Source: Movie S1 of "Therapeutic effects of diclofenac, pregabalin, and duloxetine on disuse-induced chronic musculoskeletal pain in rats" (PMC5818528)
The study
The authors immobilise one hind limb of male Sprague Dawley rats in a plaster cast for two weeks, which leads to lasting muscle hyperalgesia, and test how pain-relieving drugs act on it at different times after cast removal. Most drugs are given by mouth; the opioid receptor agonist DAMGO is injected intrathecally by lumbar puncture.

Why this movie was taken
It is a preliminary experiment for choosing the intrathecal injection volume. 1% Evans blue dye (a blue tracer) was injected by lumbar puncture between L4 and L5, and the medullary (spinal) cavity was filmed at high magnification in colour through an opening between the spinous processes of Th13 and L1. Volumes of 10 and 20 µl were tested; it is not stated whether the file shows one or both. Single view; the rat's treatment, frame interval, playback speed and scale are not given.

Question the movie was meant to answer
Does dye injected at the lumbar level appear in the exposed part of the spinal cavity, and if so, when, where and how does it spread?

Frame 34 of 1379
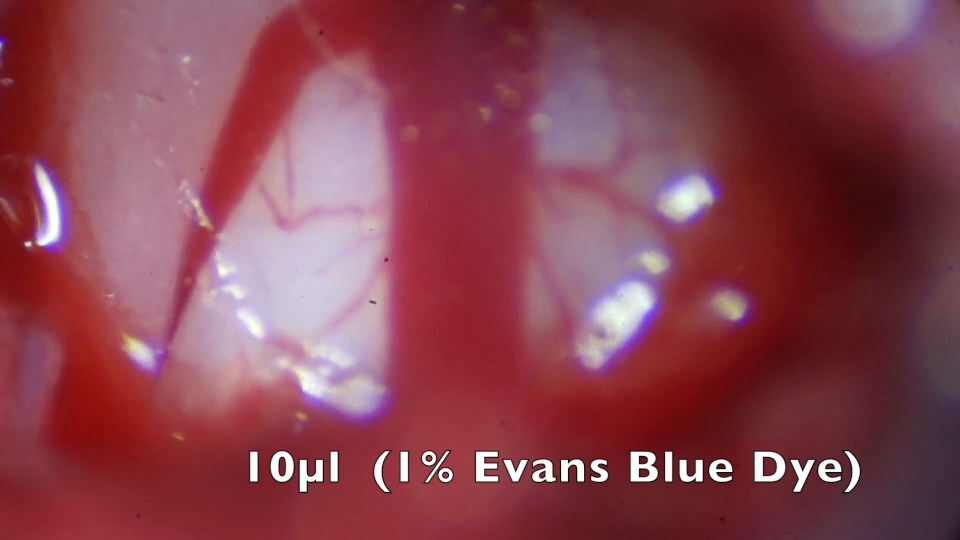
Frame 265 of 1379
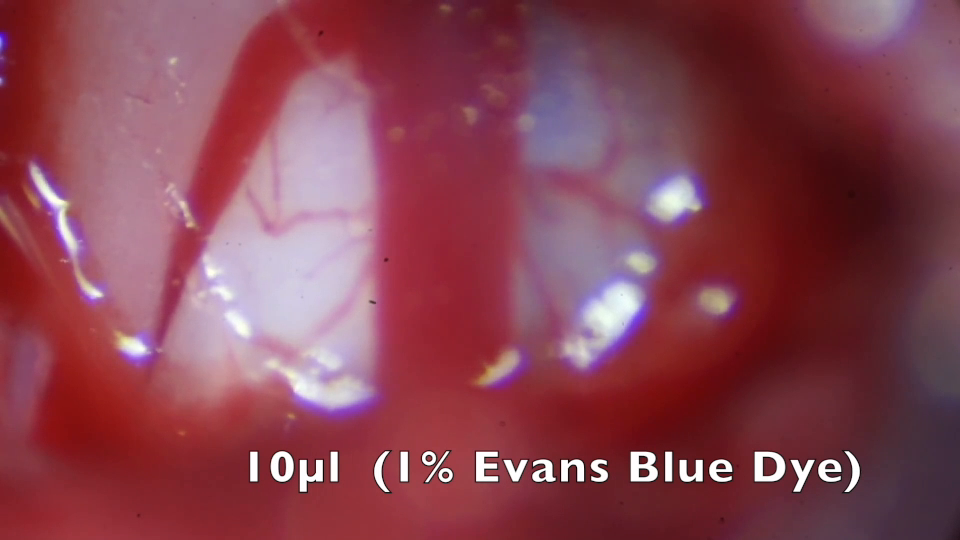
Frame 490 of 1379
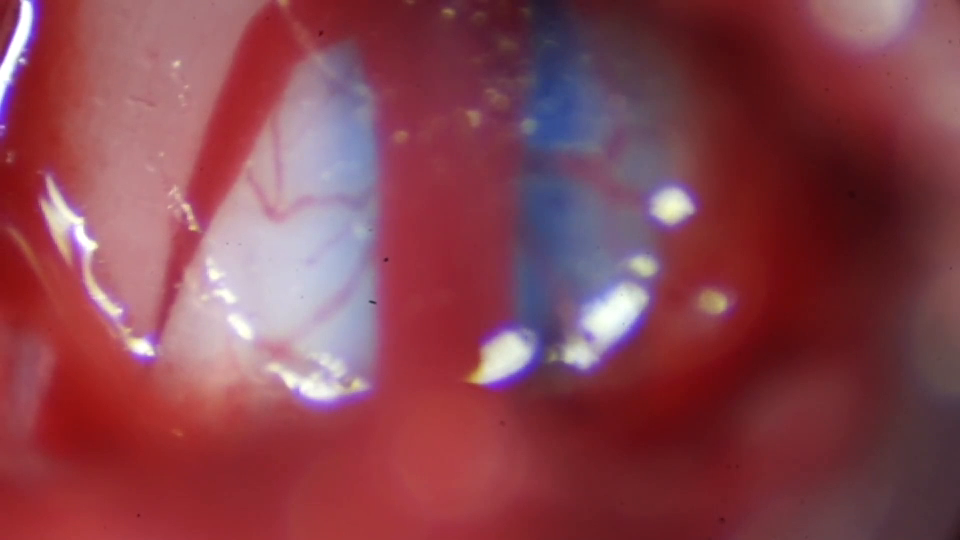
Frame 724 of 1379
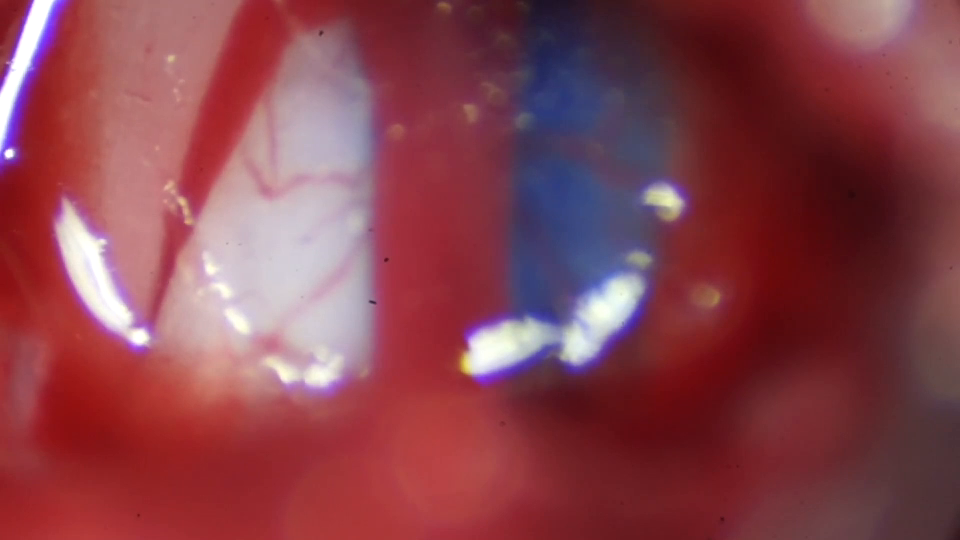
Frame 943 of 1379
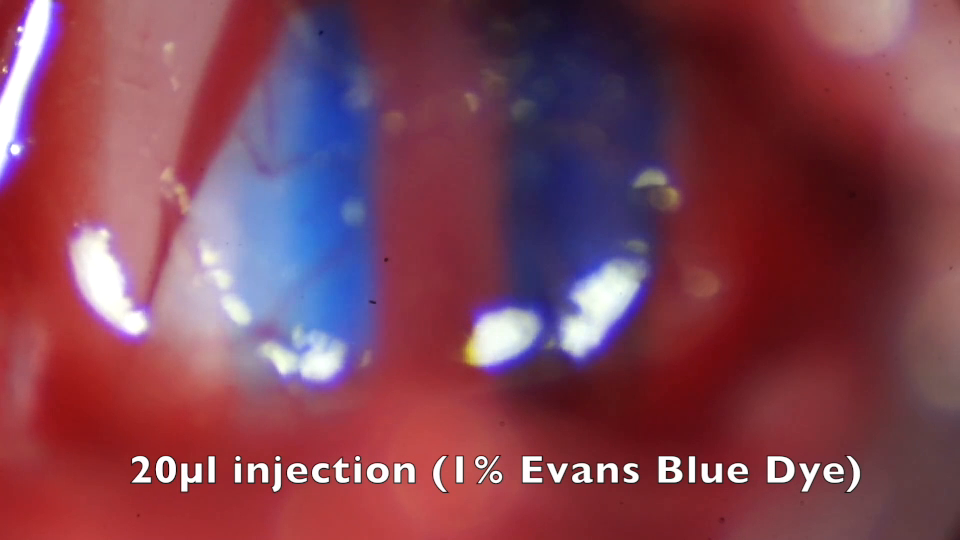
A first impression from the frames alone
Dye arrivals repeatedly favour the same side of the cord. Seen: the side away from the oblique vein shows the faint early tint, leads the surge near frame 310, takes all of the step at about frames 493-550, and darkens about 40 frames before the other side under the 20 µl caption. Inference: a repeated order suggests a stable preferred CSF path, such as a lateral channel bounded by arachnoid septa or roots, rather than chance mixing. A fixed off-centre needle would produce the same order. For drug delivery, the two dorsal horns could receive a dose at different times and in different amounts.

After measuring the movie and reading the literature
Injected dye filled one spinal side first
In the one film available, which appears to show one rat, blue dye injected into the lower spine rose first or only on the right of the picture in 3 of 3 episodes, and the left matched it only at the end; why is untested.

The test that would settle the cause, moving the needle or tilting the animal in several rats, cannot be run on this file. So the order of arrival can be judged here, but not why it occurs.

Dye injected in the lower back coloured the exposed cord first or only on the right of the picture in 3 of 3 episodes, in one film that appears to show one rat. I measured light absorption on both sides after motion correction, and found no splice or saturation. With 20 shifted pairs of patches, the right was first in 20 of 20 for the surge, the only side to rise in 20 of 20 for the step near frame 500, and first or only in 13 to 18 of 20 for the 20 µl episode, depending on the measure. The last is the weakest, because the right was already dark.

Several measurements went against the simple story. The steep part of the surge reached both sides together. Tint before frame 265 is not secure, because muscle patches drifted too. The right began its last rise around frame 733-754, partly before the 20 µl caption. The left appeared to lose dye during the step in most measures, but was flat when blue/red was corrected by bone in the original patches. The sides end about equal (ratio 1.0), though the right is near the camera's dark floor.

A fixed difference in depth or lighting would keep the ratio between sides constant. It rose, then fell to about one, under every usable reference. So the sides were supplied differently for a time: that much is seen. Poor mixing at the midline is inferred.

The first reader's stable path cannot be told from an off-centre needle, a tilted rat, or pooling in the opening, where wet highlights grow. I favour needle or tilt. Three episodes in one run are not independent, since each starts from the imbalance left by the last.

The paper uses the film to choose 20 µl and does not mention sides. Figures 1 and 7, which I viewed, show no dye, and Movie S2 shows paralysis only. The nearest paper opened, PMC5351861, computes that injection position and angle alter intrathecal spread; PMC3350003 reports repeated one-sided epidural block. What is left as new is a filmed left-right time course in one rat: a new case of a known kind, useful mainly as a caution that small doses may be uneven at first.

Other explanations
1. Off-centre needle, bevel or jet, or body tilt with dense dye: not testable here, not excluded, the simplest source of a repeated side (about 55%).

2. Stable lateral CSF path or septum: allowed by the right-only step, weakened by the simultaneous jump and final equality; needs several rats (about 20%).

3. Epidural or subdural dye, or leak into the opening: wet highlights grow along the lower edge; the dye layer was not verified (about 15%).

4. Optics only (depth, lighting, focus): a constant right/left ratio is predicted; it rose then fell to about 1 under every usable reference and gamma of 1.0-2.6. Right-only step in 20/20 patch pairs. Rejected for the step and the ratio (<5%). It could still bias absolute values: the right is near a floor (red 31-36 of 255), so late equality may be partly compression.

5. Chance mixing: 3 of 3 the same way in one run is weak evidence by itself, because later episodes inherit the earlier imbalance.

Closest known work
Nearest opened: PMC5351861, computed intrathecal injection in a human cervical model; catheter position (including dorsolateral) and angle alter solute spread. Same: injection geometry shapes distribution. Differs: cervical, human, simulated.

PMC3350003 (opened): repeated one-sided epidural block in a patient, attributed to a midline epidural septum; also lists positioning, lateral catheter displacement and uneven spread. Same: repeated same-side spread and the same rival causes. Differs: epidural, human, not filmed.

PMC12736031 (opened): arachnoid septa divide the subarachnoid space and direct CSF; anatomy only.

PMC11376581 (opened): methylene blue after lumbar puncture in rat cadavers; no left-right timing in the passages read.

PMC6434898, PMC8822685, PMC10216595, PMC7706057, PMC2900238 (keyword passages only): no left-right dye timing in what was read. PMC13730890 (abstract opening only): unilateral spinal anaesthesia by lateral posture is in clinical use.

Left as new: a filmed left-right time course of lumbar dye at the exposed cord in one rat.

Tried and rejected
Splice or repeated frames: none. Saturation at sampled frames: none. Breathing phase: rest-only traces give the same order. Depth-only optics: rejected for the step and ratio. Gamma 1.0-2.6 and four references: right-only step survives all; left fade fails in one (bone-corrected blue/red, original patches). Patch jitter: episodes 1 and 2 20/20, episode 3 13-18/20. Early tint before frame 265: not accepted, muscle controls drift. Script in a check failed partway; its timing was redone in a check. The output of a check was cut off; jitter was rerun in a check. Movie S2: no dye view. Searches covered titles and abstracts only and found no filmed left-right dye timing in rat.

